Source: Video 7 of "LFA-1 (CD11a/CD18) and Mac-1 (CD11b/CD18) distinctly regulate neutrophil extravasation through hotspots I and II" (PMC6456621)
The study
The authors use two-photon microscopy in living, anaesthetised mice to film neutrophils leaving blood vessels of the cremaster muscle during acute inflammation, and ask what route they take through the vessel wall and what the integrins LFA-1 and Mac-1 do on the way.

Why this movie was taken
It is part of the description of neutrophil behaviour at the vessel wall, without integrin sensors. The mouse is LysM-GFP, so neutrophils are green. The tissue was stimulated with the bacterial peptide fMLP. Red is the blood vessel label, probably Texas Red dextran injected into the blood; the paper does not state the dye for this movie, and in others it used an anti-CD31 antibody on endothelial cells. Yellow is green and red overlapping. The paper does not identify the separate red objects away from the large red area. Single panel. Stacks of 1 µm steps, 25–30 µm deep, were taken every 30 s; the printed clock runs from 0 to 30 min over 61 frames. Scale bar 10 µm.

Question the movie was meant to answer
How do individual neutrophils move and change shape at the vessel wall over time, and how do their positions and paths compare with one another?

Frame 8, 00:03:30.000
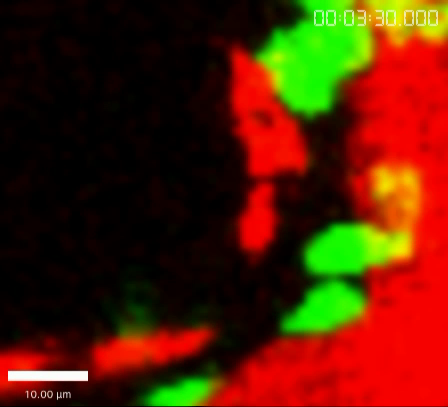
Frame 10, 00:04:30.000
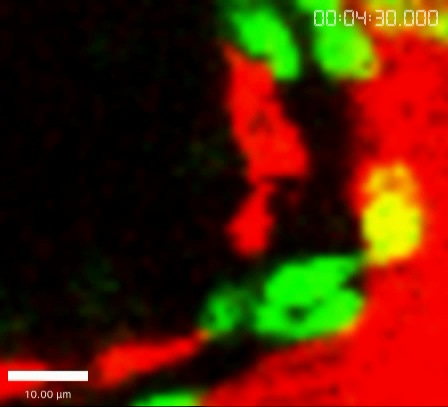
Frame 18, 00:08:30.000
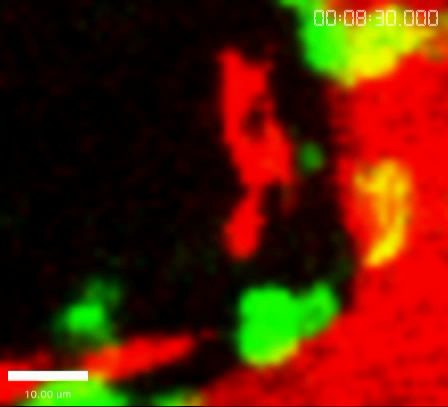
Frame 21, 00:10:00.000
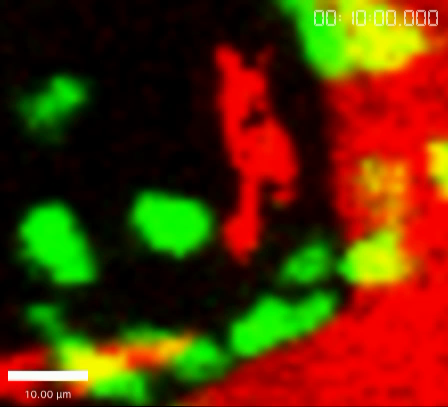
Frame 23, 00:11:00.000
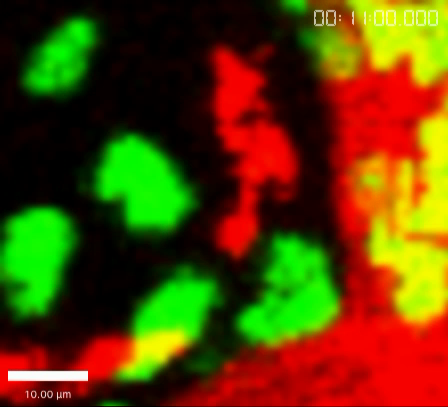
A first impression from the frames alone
One narrow point in the wall is used repeatedly for about 25 minutes. Seen: the early tether, the 19:00-22:00 process, the cell emerging at 22:30-23:30 and the 25:30-28:00 neck cross the margin at nearly the same place relative to the patch and strip. Bulges at 9:30, 12:00 and 14:00 occur there too. Most of the nearby margin shows no crossing. Established: exit hotspots are known in inflamed venules. Inference: the point stays preferred even in gaps when no cell is visibly protruding, which suggests a local wall feature or persistent cue more than simple following.

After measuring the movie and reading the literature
Three white blood cells share one exit zone
In one 30-minute film, three neutrophils in a row come out of, or stay tethered to, the same few-micrometre stretch of an inflamed mouse vein, an exit hotspot that the source paper itself reports from this film.

Neutrophils leaving this inflamed venule do share a stretch of wall, but the case is smaller than the first reader made it. Depth and wall labels are missing, so why they share it is untested.

Four cells can be followed from over the vessel to outside it on this margin, all in the second half. Three have a body or tail in the same 6-7 µm zone opposite the lower tip of the red patch; two first emerge there. Two have left by 24 min and the third is still tethered at the end. Earlier frames show tethers, contacts and bulges at the same place from about 2 min, but no complete exit that I could follow.

After correcting 6.6 µm of drift I mapped every place where green joined inside and outside. Necks fall at 27.75 ± 1.5 µm along the margin. Eight episodes spread by 2.1 µm against 8 µm at random (p=0.00015); four clearer events give p=0.007. The episodes may share cells. Several measurements soften this. One cell bulges out 8-9 µm away and slides until its tail sits in the zone; another appears off-site. By first emergence p=0.017, and adding the two other occupied sites p=0.011. The rest of the wall is not quiet: at the lower corner a cell passes outward at about 24:30-28:00.

A weak place or cue in the basement membrane and pericyte sheath is my leading inference, at about 60%. Following is not excluded: the second cell emerges while the first cell's tail still crosses the site. Nor is tail anchoring. The argument that the preference outlasts cell presence is weak: the margin is empty in frames 30-35, but a dim green body lies over the vessel beside the site for most of the film. It dips midway, and long-lived green objects also sit elsewhere on this wall and in Videos 5 and 6. The view behaves like a depth projection.

The finding belongs to the paper. Video 7 is titled 'continuous penetration of the endothelium through the same spot', Fig. 3f tracks the same three cells, and the text calls it hotspot II and proposes barrier and signalling causes. Video 1 shows the behaviour again. Later work links such hotspots to mast cells, and pericyte gaps are known candidates. What I add is position statistics and earlier contacts; interest is low.

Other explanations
1. Follow-the-leader, or a track left by earlier cells. For: at f46-47 cell 2 emerges while cell 1's tail still spans the site. Against: contact resumes after the gap in f30-35. Not separable here. About 45%, can coexist with a wall feature.

2. Tail anchoring rather than exit: bodies leave over a wider zone and tails converge. For: cell 1 slides 8-9 µm; 2 of 4 first emergences lie off-zone; the paper describes trailing-edge attachment. Against: cells 2 and 3 emerge in the zone. About 35% for a large part of the clustering.

3. A resident or stuck LysM-GFP cell marks or attracts to the exit. For: near-permanent textured body. Against: its upper part falls to mean 30 at f38, so it may be several cells in succession; green present in >90% of frames also occurs along the walls in Videos 5 and 6 and at the top site of this film, so it is not special to the exit; identity unmarked. About 20%.

4. Projection: crossings at different depths overlap. For: red is hardly reduced where green is bright over the vessel (226 vs 234 at f7; 208 vs 215 at f57), as in a projection. Against: necks end repeatedly at the same foot. About 15%. Untestable here.

5. Chance or registration error: p between 0.00015 and 0.017 depending on scoring, window chosen after the fact. About 5%.

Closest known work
Nearest: PMC6456621 (source, opened): same movie, same three cells, same conclusion. Left as new: position statistics, and contacts in the same zone before 22:00. Nothing new in mechanism.

PMC9672103 (opened in passages): TNF-stimulated cremaster; hotspots of >3 consecutive neutrophils leaving the wall in the same area, about 70% within 10 µm of mast cells. Same phenomenon with a cause tested; different stimulus.

PMC3448630 (opened in passages): neutrophils use pericyte gaps and matrix low-expression regions; notes unexplained 'hot spots' of venule segments. Same candidate wall feature, different stimulus.

PMC8437435 (opened in passages): endothelial junctional membrane protrusions as exit hotspots; different layer, HUVEC in the passage read.

PMC10503216, PMC4859536, PMC13694715 and PMC10431918: search abstracts only.

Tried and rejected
A narrow 'point' (zone 24-31 µm). 'No other crossings nearby' (corner and top sites). Eight episodes as eight exits: narrowed to 3 of 4 followed cells. Pure drift artefact, after registration. Duplicate frames: none (minimum frame difference 7.9). One persistent green object: not established, dips at f37-42. The persistence test also picks up time stamp and scale bar as components, so only its map was used. A randomisation restricted to first emergences of the four followed cells was not run.

